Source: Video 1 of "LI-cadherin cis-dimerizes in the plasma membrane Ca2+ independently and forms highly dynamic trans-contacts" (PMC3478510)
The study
The authors express LI-cadherin, a non-classical cadherin with a short cytoplasmic tail, fused to fluorescent proteins in cultured cells, and study its distribution, interactions and lateral mobility with and without extracellular calcium.

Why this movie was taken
It belongs to the calcium-removal experiments. The cells are very probably living HEK293 cells (human embryonic kidney), transiently transfected with LI-cadherin tagged with YFP at its intracellular C terminus (LI-YFP). Yellow signal reports where LI-YFP is. Calcium-containing buffer was exchanged for calcium-free buffer, then the calcium chelator EGTA was added to 2 mM (t = 0 in the paper). Single-panel confocal time series at 37 °C, optical section about 0.8–1.4 µm. No clock, scale bar or mark of EGTA addition is visible in the two frames supplied; the frame interval is not stated. Unsure: the text also cites Video 1 once for photobleaching, although other videos are cited for those experiments.

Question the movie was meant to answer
Does the distribution of LI-YFP, or the shape and position of the cells, change when extracellular calcium is removed, and if so where and how fast?

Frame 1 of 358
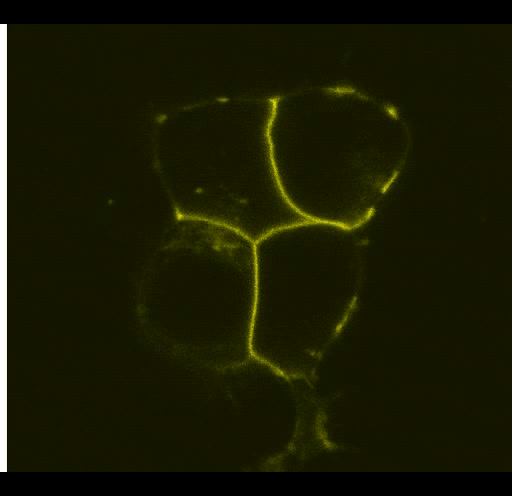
These are very probably HEK293 cells making LI-YFP, a cadherin that spans the plasma membrane and carries its fluorescent tag on the cytosolic end. Known from other work, LI-cadherin has seven extracellular cadherin repeats rather than the classical five, and a tail of only about 20 residues that does not resemble the classical cadherin tail (PMC8427231). Calcium bound between most of the repeats stiffens the ectodomain, although the link between the second and third repeats binds none (PMC8427231), and LI-cadherin adhesion needs calcium. Chelating calcium with EGTA therefore tests whether that binding is what holds LI-YFP at contacts, and whether the cells stay together without it.

At this moment adhesion looks intact. Four cells sit tightly packed, and LI-YFP forms continuous lines along their shared borders, meeting at three-way junctions without visible gaps. Two unresolved membranes overlap at each border, which alone would about double the signal, but the borders are roughly six times brighter than the plain free membrane, so LI-YFP is probably trapped there by trans binding. Bright patches on the free edges may be cis clusters, membrane folds, or contacts with unlabelled neighbours. Diffuse internal signal in one lower cell is probably LI-YFP in the secretory pathway, and the scattered puncta could be vesicles. A broad, spiky labelled process leaves the cluster below. Nothing here shows whether calcium has already been lowered.

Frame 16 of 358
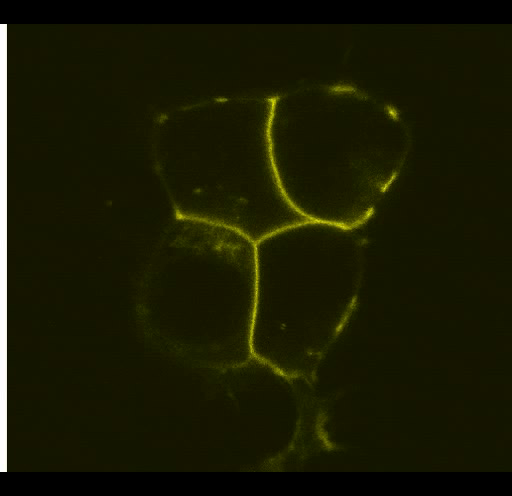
LI-YFP stays at the cell contacts and the four cells keep their positions, so trans adhesion still appears intact. The borders remain continuous and bright against the faint free membranes, and no junction has opened. Either calcium is still present, or its removal has not yet produced a visible effect; the frames cannot say which.

What does change is small and looks like ordinary living-cell activity. The slight kink in the border between the two upper cells has smoothed a little, probably because cortical tension or pressure in the two cells shifted while their membranes stayed attached. The reticular internal signal in the lower cell has rearranged slightly, as expected of secretory membranes, and a small punctum has appeared in its neighbour, probably a vesicle entering the optical section. One punctum is not evidence of cadherin endocytosis. These changes appear together late in the interval because each scan is held over several video frames, so their speed cannot be judged.

The patches on the free edges keep their places, but this is only the second separate scan, too few to call them stable.

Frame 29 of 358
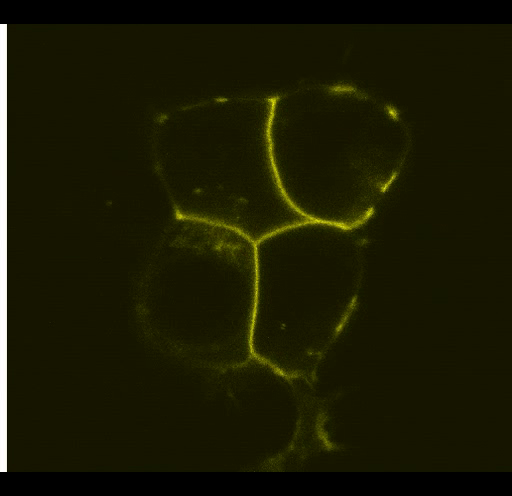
The cells and their LI-YFP show no visible change: the borders stay continuous, the three-way junctions stay closed, and the patches on the free edges keep their places. This is no new evidence for stable adhesion, because even the small puncta and the fine texture of the secretory membranes in the lower cell have not moved. In living cells at 37 °C such structures usually shift between scans, so the movie is holding a single scan here, and no biological change can be read from it. Whether calcium has been lowered yet remains unknown.

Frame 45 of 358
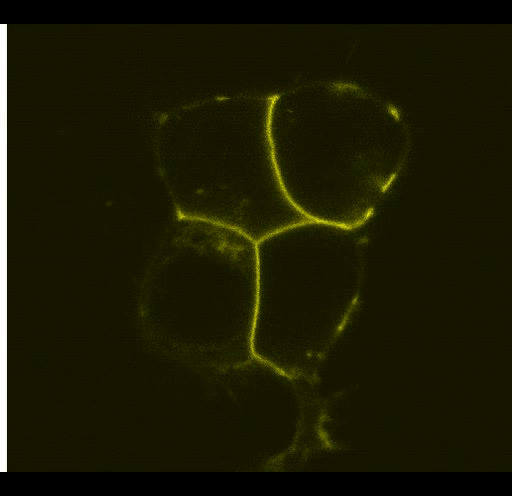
LI-YFP still holds the cell contacts: across two new scans, the shared borders stay continuous and bright and the three-way junctions stay closed. Trans binding therefore probably persists, although the movie still does not show whether calcium has been lowered.

Some vesicle-like structures turn over and others stay. The punctum that had appeared in the lower cell without the reticular signal is gone, while a small pair of puncta near that cell's lower free edge, present from the start, keeps its place. Faint specks appear beside the border in one upper cell. Vesicles moving through the thin optical section would explain this, and no puncta are seen budding from the borders, so it is not evidence of cadherin internalisation.

Most free-edge patches have kept their places through these scans, which better supports stable clusters or folds. The uppermost one has become dimmer and more diffuse, perhaps as a membrane fold relaxed or tilted out of focus. The outer margin of one upper cell sits very slightly further in, too little to call retraction.

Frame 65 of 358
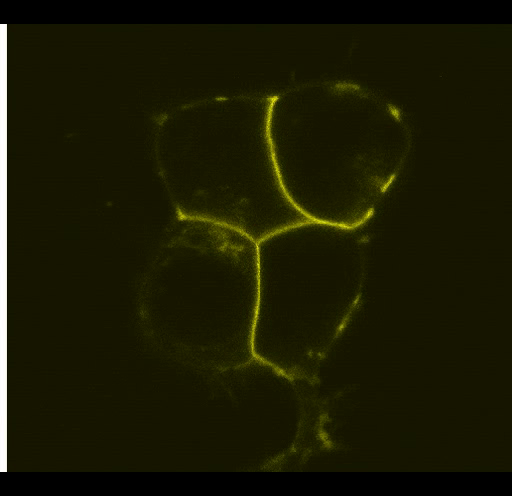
LI-YFP still holds the four cells together. The shared borders keep their brightness and course, and the three-way junctions stay closed, so there is still no sign that trans binding is failing. Most of this interval is one held scan, with the changes appearing together near its end, so it adds only one new look at the cells.

That look shows membrane traffic and edge movement. The specks beside the border in one upper cell are gone and the brightest punctum in its neighbour has faded, as expected if vesicles leave the thin section, while the secretory membranes below have rearranged. The short border leading to the labelled process has become slightly lumpier, perhaps from a small membrane fold.

The uppermost free-edge patch has a crisper outline but has not regained its brightness, which is now about two thirds of that in the first scan, so this one patch is slowly losing LI-YFP or leaving the section while the others hold. The margin that had moved inward has come part of the way back, which fits a small fluctuation of membrane or focus better than the start of retraction.

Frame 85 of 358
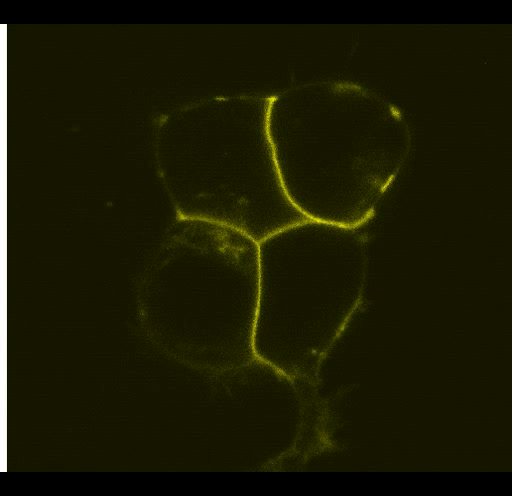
LI-YFP may be starting to leave its concentrated sites in the lower part of the cluster, while the borders around the upper cells still hold. The four cells stay joined and every three-way junction stays closed. The changes arrive together at one scan change, so this is one new look at the cells and gives no rate.

In that look, the border between the two lower cells loses just under a tenth of its signal, more than it had varied before, whereas the border between the two upper cells is undimmed. On the lower cell without the reticular signal, the patchy side edge now carries a more even line of LI-YFP, and the bright patches on the labelled process become diffuse. Dispersal of LI-YFP clusters and early loss of calcium-dependent binding would explain all three together; membrane folds relaxing or leaving the thin section could explain the edge and process alone. One scan cannot decide between them.

The border between the two upper cells has regained a slight waviness. Because a kink there smoothed out earlier, the paired membranes probably flex back and forth as tension and pressure shift in the two cells, without coming apart. The nearby puncta have also rearranged, as moving vesicles would.

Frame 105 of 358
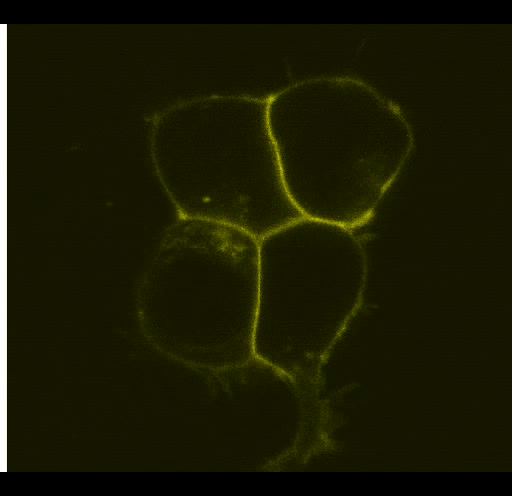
LI-YFP is now leaving the contacts and patches across the whole cluster and spreading over the free membranes, the clear sign here that calcium-dependent binding is failing. All the shared borders dim by about 15 to 25 per cent over two new scans, while the plain free membrane of the upper cells brightens. Patch loss and the gain of an even outer line come together, mostly in the first of these scans. The likely cause is calcium loss: softened ectodomains release their partners, and LI-YFP, lacking a catenin link to actin, diffuses sideways within the membrane. The total signal of the cluster barely changes, so the protein is being redistributed rather than bleached; a focus shift would not easily explain opposite changes at borders and edges.

The upper cells begin to round at the same time. Their free surfaces bulge outward and the border between them straightens slightly, as cortical tension would do once contact binding opposes it less.

The cells nevertheless remain joined, with no gap at the three-way junctions, so losing LI-YFP enrichment does not immediately separate them. The brighter internal punctum is too little to indicate endocytosis. The patches' dispersal favours clusters over fixed folds.

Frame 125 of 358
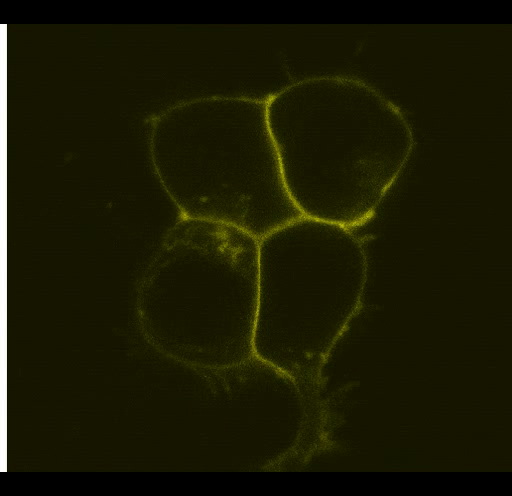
LI-YFP keeps leaving the contacts: in one new scan the borders lose a few more per cent of their original signal, to roughly four fifths of it, while the four cells remain attached. The free membranes keep their thin, continuous line, and the patch on the upper free edge of one upper cell fades a little more, as expected if remaining clusters are loosening. Since two membranes lie together at each border, part of the remaining brightness there needs no trans binding.

A bright patch persists at the outer end of the border between an upper and a lower cell. The lower cell's sharp margin meets the border well inside that end, leaving a small wedge with thin labelled strands in it, so the patch lies mostly along the upper cell and may be tilted or overlapping membrane rather than a simple two-cell contact.

The bright internal punctum has faded and the secretory membranes have rearranged, which fits ordinary traffic through the section better than accumulating endocytosed cadherin. The border between the upper cells flexes slightly and continues to straighten overall, without opening.

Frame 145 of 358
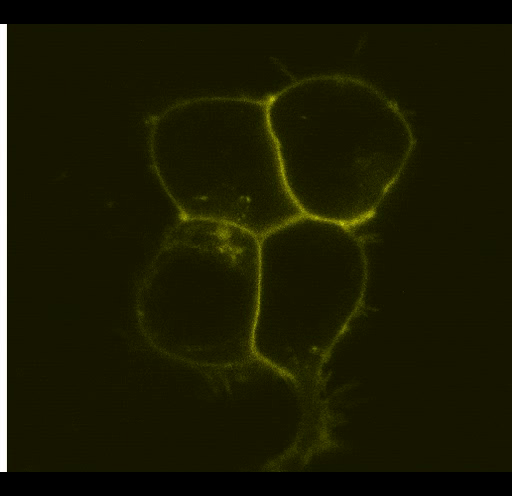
LI-YFP continues to spread out within the plasma membrane while the four cells stay attached. All the shared borders dim again in one new scan, to about three quarters of their original signal, and the free membranes keep their thin line. The total signal of the cluster does not fall with them, so this is continued release from trans binding rather than bleaching. The bright patch at the outer end of one upper-lower border does not dim. The three-way junctions show no gap, so whatever still holds the cells together does not require the earlier LI-YFP enrichment.

Fine labelled spikes, probably filopodia or retraction fibres, show more clearly on several free edges, consistent with LI-YFP entering them, although they may simply have moved into the section.

Inside the lower cell with the secretory signal, a rounded body begins to stand out from the diffuse patch beneath its upper border. Membranes of the Golgi gathering into the section would look like this, as would an endosome. In one upper cell, puncta now form a small arc beside the border, and a faint speck appears in its neighbour. Endosomes carrying internalised LI-YFP are possible, but similar puncta came and went before the redistribution.

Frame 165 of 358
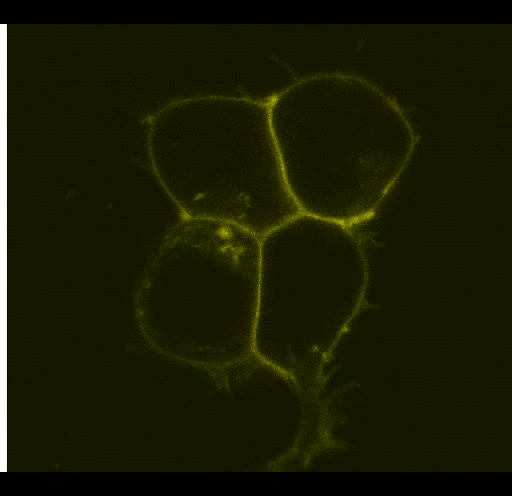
LI-YFP keeps moving out of the contacts, and the four cells still hold together. Over two new scans the shared borders lose about a tenth more of their signal, reaching roughly two thirds of the original, and the line on the free membranes strengthens slightly. The border between the upper cells has lost most of its waviness and bow, with no gap opening. As the free surface of one upper cell bulges further, the two upper cells are rounding against each other. The bright patch at the outer end of one upper-lower border persists; tilted or overlapping membrane could keep the signal high there.

The spikes on the free edges persist across two new scans, so they are probably real protrusions carrying LI-YFP.

The puncta beside the border in one upper cell also remain, now as a faint cluster and an elongated body, unlike the earlier transient specks. Below, the rounded body in the secretory signal becomes compact and bright in the latest scan. The average signal of that part of the cytoplasm hardly changes, so LI-YFP already inside the cell may be gathering into one compartment. Endosomes collecting internalised LI-YFP remain possible, but Golgi or vesicles shifting within the section would look the same.

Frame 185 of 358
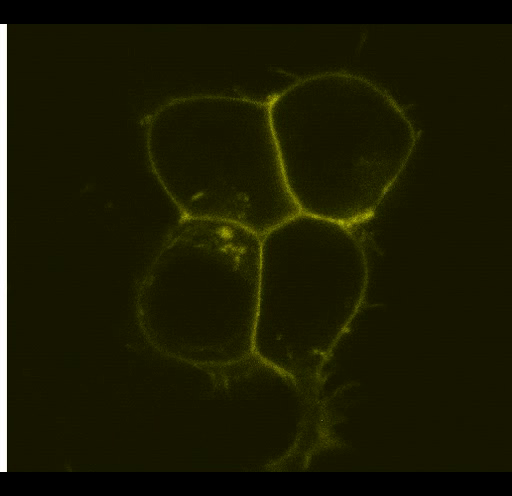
LI-YFP redistribution has slowed: in one new scan the borders dim by only about 2 per cent, and the four cells remain attached with no gap at the three-way junctions. Release and sideways diffusion may be approaching a new balance, but one scan cannot establish that. The bright patch at the outer end of one upper-lower border persists, only slightly lumpier.

The shape change is now clearer than the change in LI-YFP. The notch between the two upper cells deepens, and their shared border becomes shorter and straighter, as expected when two adhering cells round up and give up the edge of their contact.

The thin protrusions move too. One on the shoulder of an upper cell has swung closer to its surface, and others have changed angle, which fits flexible filopodia better than taut retraction fibres.

Inside, the elongated body in one upper cell and the rounded body below persist, so they are longer-lived compartments, endosomal or secretory. A faint speck appears in the neighbouring lower cell, and the punctum near its free edge lies close against that edge; neither shows internalisation.

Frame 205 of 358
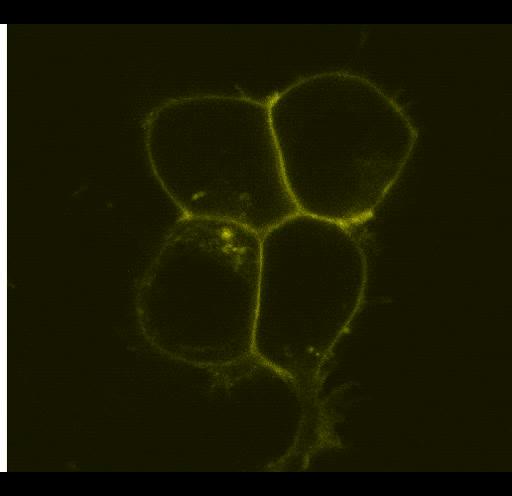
LI-YFP continues to leave the contacts slowly: the borders dim by about another 3 per cent in one new scan, and the four cells stay joined with no gap at the three-way junctions. Redistribution has therefore slowed but not stopped. Release remains uneven: the patch on the outer shoulder of one upper cell has become more diffuse, while the patch lower on that cell's free edge and the one at the outer end of its border with the lower cell stay bright. The latter is probably tilted or overlapping membrane.

The thin protrusions have changed again, with the spike beside the junction between the upper cells lost from view and another clearer nearby, as expected of moving filopodia.

In the lower cell without the reticular signal, the punctum beside the free edge now appears as two separate puncta inside it, so vesicles fit better than a membrane fold. They could be endosomes, but no budding is visible, and the other speck there has disappeared, as in ordinary traffic. The longer-lived compartments in the neighbouring cells persist.

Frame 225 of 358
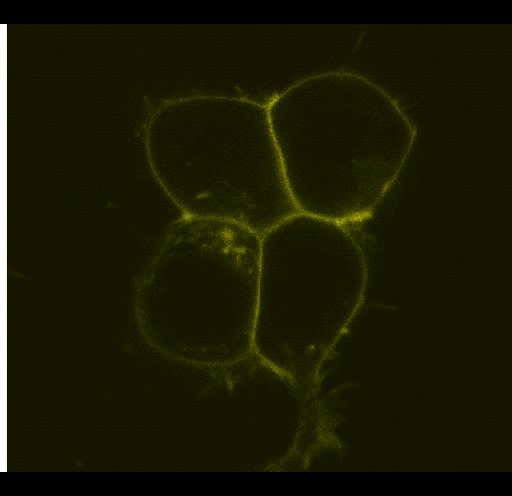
LI-YFP still drifts out of the contacts rather than holding a steady state: over two new scans the borders lose about 7 per cent of their remaining signal, most clearly the short border between an upper cell and the lower cell diagonal to it. The four cells stay joined, and no dark gap opens at the three-way junctions. The bright patch at the outer end of one upper-lower border also persists. What keeps the cells together is unclear. In other work HEK293-type cells carry N-cadherin and aggregate in a calcium-dependent way (PMC5936767), so that cadherin should fail too if calcium is gone; residual LI-YFP binding, other adhesion molecules or attachment to the dish could contribute.

The surface remains active. A fine protrusion on the side of one lower cell looks longer and clearer, and another now stands out at the shoulder of an upper cell. Filopodia extending or swinging into the thin section would explain both.

Inside, the rounded body within the secretory signal has become dimmer and less compact. In the neighbouring cell the two puncta first shift relative to each other, then one disappears. This turnover gives no sign that internalised LI-YFP is accumulating.

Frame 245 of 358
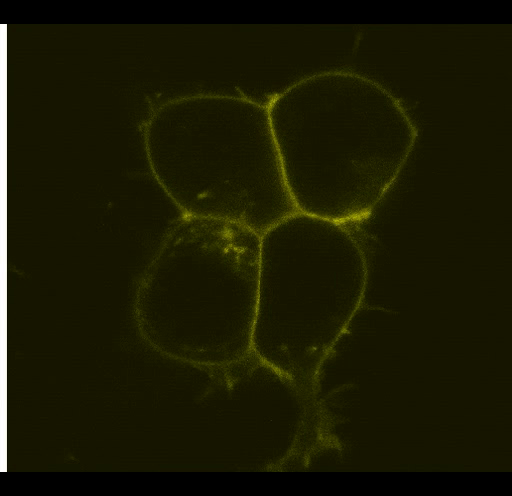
LI-YFP keeps its balance between contacts and free membranes through one more new scan, and the four cells remain joined without a dark gap at the three-way junctions. A pause of one scan is too short to call a plateau.

The border between the two upper cells is now clearly wider at its lower end than at its upper end. The paired membranes probably lie tilted in the section there, as rounding cells pull their facing surfaces apart from upright; they do not split into two lines, so this is not separation. The border between the two lower cells stays narrow and unchanged. The bright patch at the outer end of one upper-lower border persists as well.

The free surfaces keep moving: short protrusions at the outer shoulder of one upper cell have rearranged, and the spike near the junction between the upper cells is clearer, as expected of filopodia.

Inside, the elongated body in one upper cell looks smaller, the secretory signal below has resolved into finer pieces, and a faint punctum appears in the neighbouring lower cell, away from the persisting one. Vesicles turning over within the section explain this without net internalisation of LI-YFP.

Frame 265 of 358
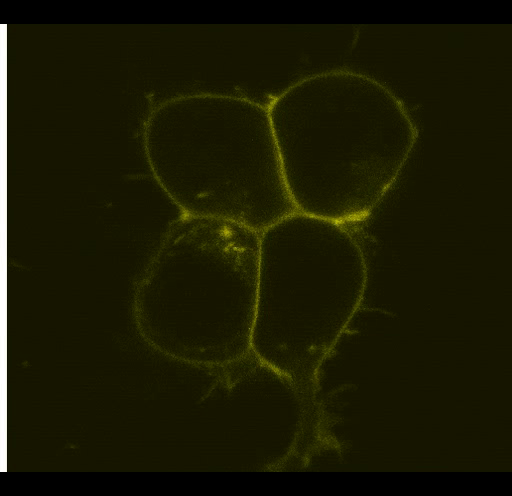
LI-YFP changes little in one new scan, with the borders only about 2 to 3 per cent dimmer, and the four cells remain joined. The point where an upper cell and the two lower cells meet is no longer a sharp Y: it has loosened into a small triangle of membrane signal, slightly dimmer inside than at its rims. Membranes tilting as the cells round, or a narrow space beginning to form between them, would both look like this; it is not a dark gap. The bright patch at the outer end of one upper-lower border is still there.

At the free surface, a small bump on the side of one lower cell now appears as a short spike, and spikes are also clearer beneath the other lower cell and beside one upper cell, while the one near the junction between the upper cells fades. Filopodia extending or swinging through the thin section would explain this, carrying LI-YFP that is now spread over the surface.

Inside, the rounded secretory body has become compact again, so its earlier dimming was reversible. The neighbouring cell's two puncta persist without multiplying, giving no sign of net internalisation.

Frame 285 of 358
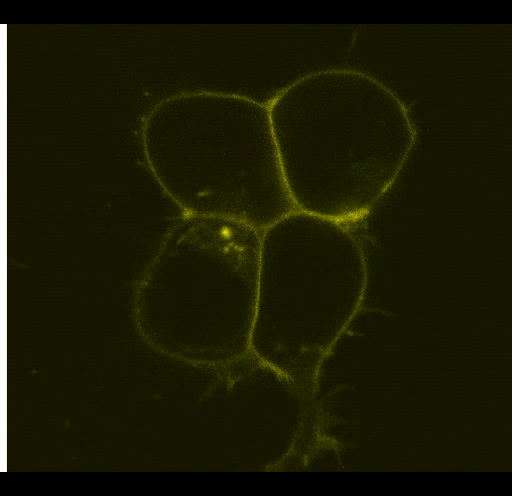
LI-YFP is still slowly leaving the contacts: after two new scans the borders carry little more than half their original signal, about 7 per cent less than before. The four cells remain joined. Continued attachment this long after the enrichment began to fall suggests that separation is not simply lagging a little behind it, although the scan interval is unknown. The loosened meeting point of the upper and two lower cells stays small and shows no dark gap. The bright patch at the outer end of one upper-lower border persists, and the notch between the rounding upper cells is deeper.

The clearest change is inside the lower cell with the secretory signal: its rounded body brightens to its strongest so far in the first new scan and stays so in the second. The surrounding cytoplasm does not gain signal on average, so LI-YFP already inside may be gathering in a Golgi-associated or endosomal compartment, or the body may have moved into better focus. The neighbouring cell's puncta fade and rearrange near its lower free edge.

Filopodia remain mobile: the long spike beside one upper cell is lost from the section, while a shorter one appears higher on the same side.

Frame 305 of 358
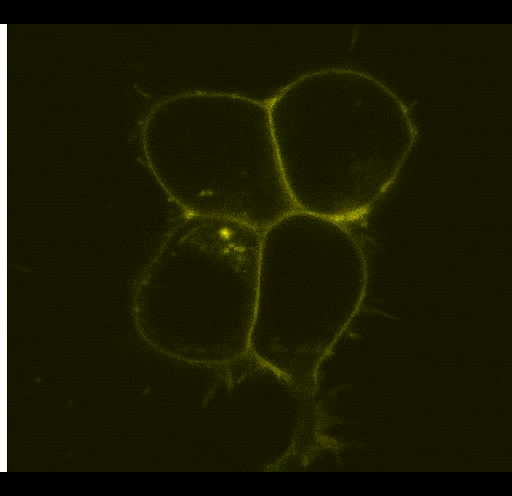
LI-YFP keeps the same balance between contacts and free membranes in one new scan, and the four cells remain joined. Because the borders have moved in small, uneven steps, this pause does not establish a plateau. The small triangle where an upper and the two lower cells meet shows no dark gap, and the bright patch at the outer end of one upper-lower border still resists dispersal.

The cell surface stays active. Spikes beneath the lower cells have become longer and more distinct, a thin one now appears off the outer shoulder of an upper cell, and the one on the side of a lower cell has changed angle. Filopodia carrying LI-YFP and swinging through the thin section would explain this.

Inside, the elongated body in one upper cell now looks like two touching puncta, so it may be a small group of vesicles. The puncta near the free edge of one lower cell have faded further, while the compact body in its neighbour persists without clear growth. This still gives no sign of net internalisation.

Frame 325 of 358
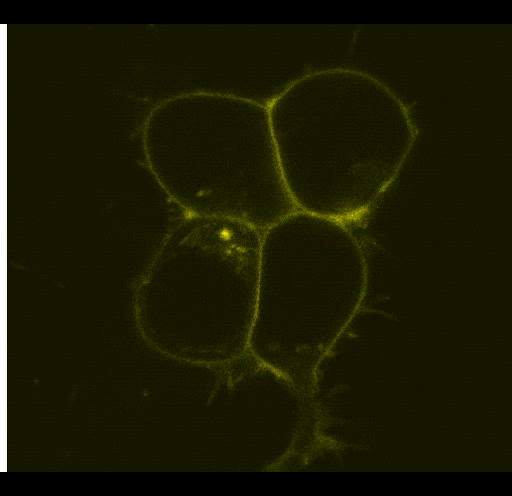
LI-YFP drifts a little further from the contacts in one new scan, leaving the borders at about half their original signal, and the four cells stay joined. The small triangle where an upper and the two lower cells meet is a little dimmer inside than its rims but not dark, so there is no resolved gap. The bright patch at the outer end of one upper-lower border persists, with a slightly more ragged outer end, as expected if small membrane folds or filopodia overlap there.

Inside, a row of faint puncta has reappeared near the lower free edge of the cell without the reticular signal. Because puncta there faded earlier, vesicles moving in and out of the section explain this better than steady internalisation. In one upper cell the two touching puncta now look like a single tilted body, so the small vesicle group has probably shifted. The compact body below persists without clear growth, while the membranes beside it look more sheet-like.

Filopodia remain mobile: a second spike appears beside the existing one on a lower cell, and those beneath the cells change angle.

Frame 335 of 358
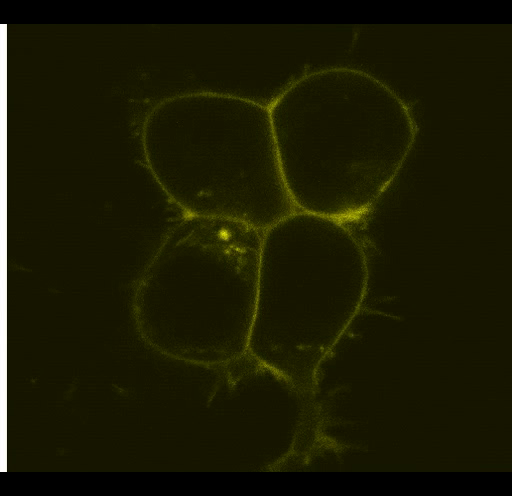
LI-YFP changes little between contacts and free membranes in this single new scan, and the four cells remain joined.

The lower end of the border between the two upper cells, already wide, becomes slightly broader and softer. The paired membranes probably tilt there within the optical section; they do not split into two lines, so this is not separation. The notch at the other end of that border is now deeper, and the border itself nearly straight, so the upper cells are still rounding. The bright patch at the outer end of one upper-lower border draws into a smoother streak, as folded or overlapping membranes could when they shift, but it does not disperse.

Filopodia remain mobile: one on the side of a lower cell is straighter and longer, and small dots beside the opposite upper cell are probably filopodia crossing the section.

Inside that upper cell, the vesicle group fades, and small specks appear near its border with the cell below. Nothing is seen budding from the border, and the compact secretory or endosomal body in the lower cell does not grow, so there is still no sign of net internalisation.

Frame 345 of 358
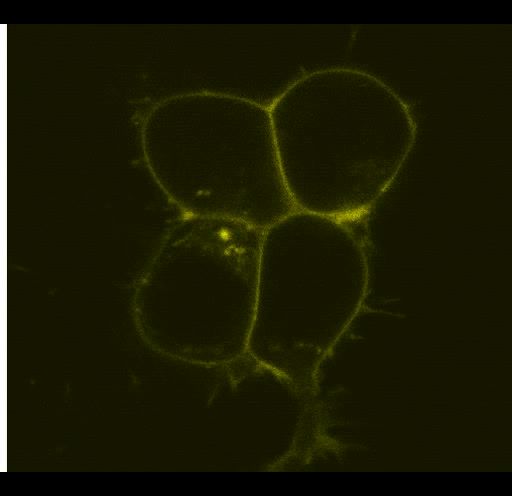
LI-YFP keeps its balance between contacts and free membranes, and the four cells remain joined. The changes again arrive in one step at the end of the interval, so this is one new scan.

In that scan, the lower end of the border between the two upper cells narrows only slightly and stays clearly wider and softer than its upper end. Its broadness is therefore lasting, and fits paired membranes lying tilted as the cells round; it still does not split into two lines. The bright patch at the outer end of one upper-lower border does not disperse, and small folds or filopodia just below it look clearer.

The vesicle group in one upper cell brightens again as two puncta, so its fading was not a lasting loss. In the lower cells, the compact body persists while fragments beneath it and puncta near the neighbour's free edge fade. This two-way traffic gives no sign of net internalisation. Filopodia have shifted slightly.

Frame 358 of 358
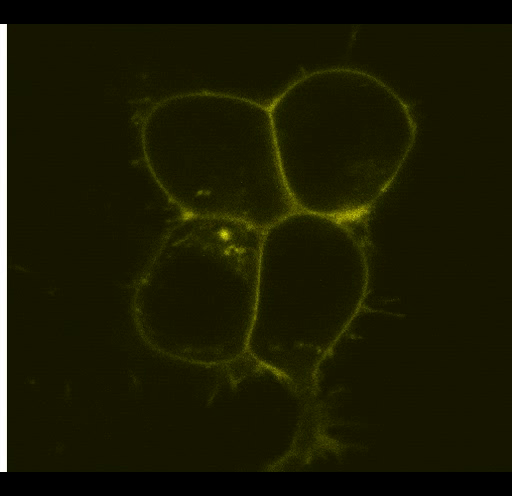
The cells and their LI-YFP show no visible change, and because even the vesicles and filopodia have not moved, the movie is holding its last scan. The stillness therefore adds no evidence that the distribution is steady or the cells attached for longer.

The movie ends with LI-YFP spread thinly over the free membranes, the shared borders at about half their original signal, the upper cells rounded, and all four cells still joined. Only about a third of the border loss had occurred by frame 105 and about two thirds by frame 165; the rest came slowly afterwards. Total signal fell by only a few per cent, so LI-YFP moved rather than bleached. This fits calcium loss releasing trans-bound LI-YFP to diffuse within the membrane, without immediate cell separation or clear internalisation. The borders are now only about twice as bright as a free membrane, which two membranes lying together could account for. The bright patch at the outer end of one upper-lower border remains unexplained. Without a clock or a mark of EGTA addition, the link to calcium removal rests on the experiment's design, and the rate stays unknown.

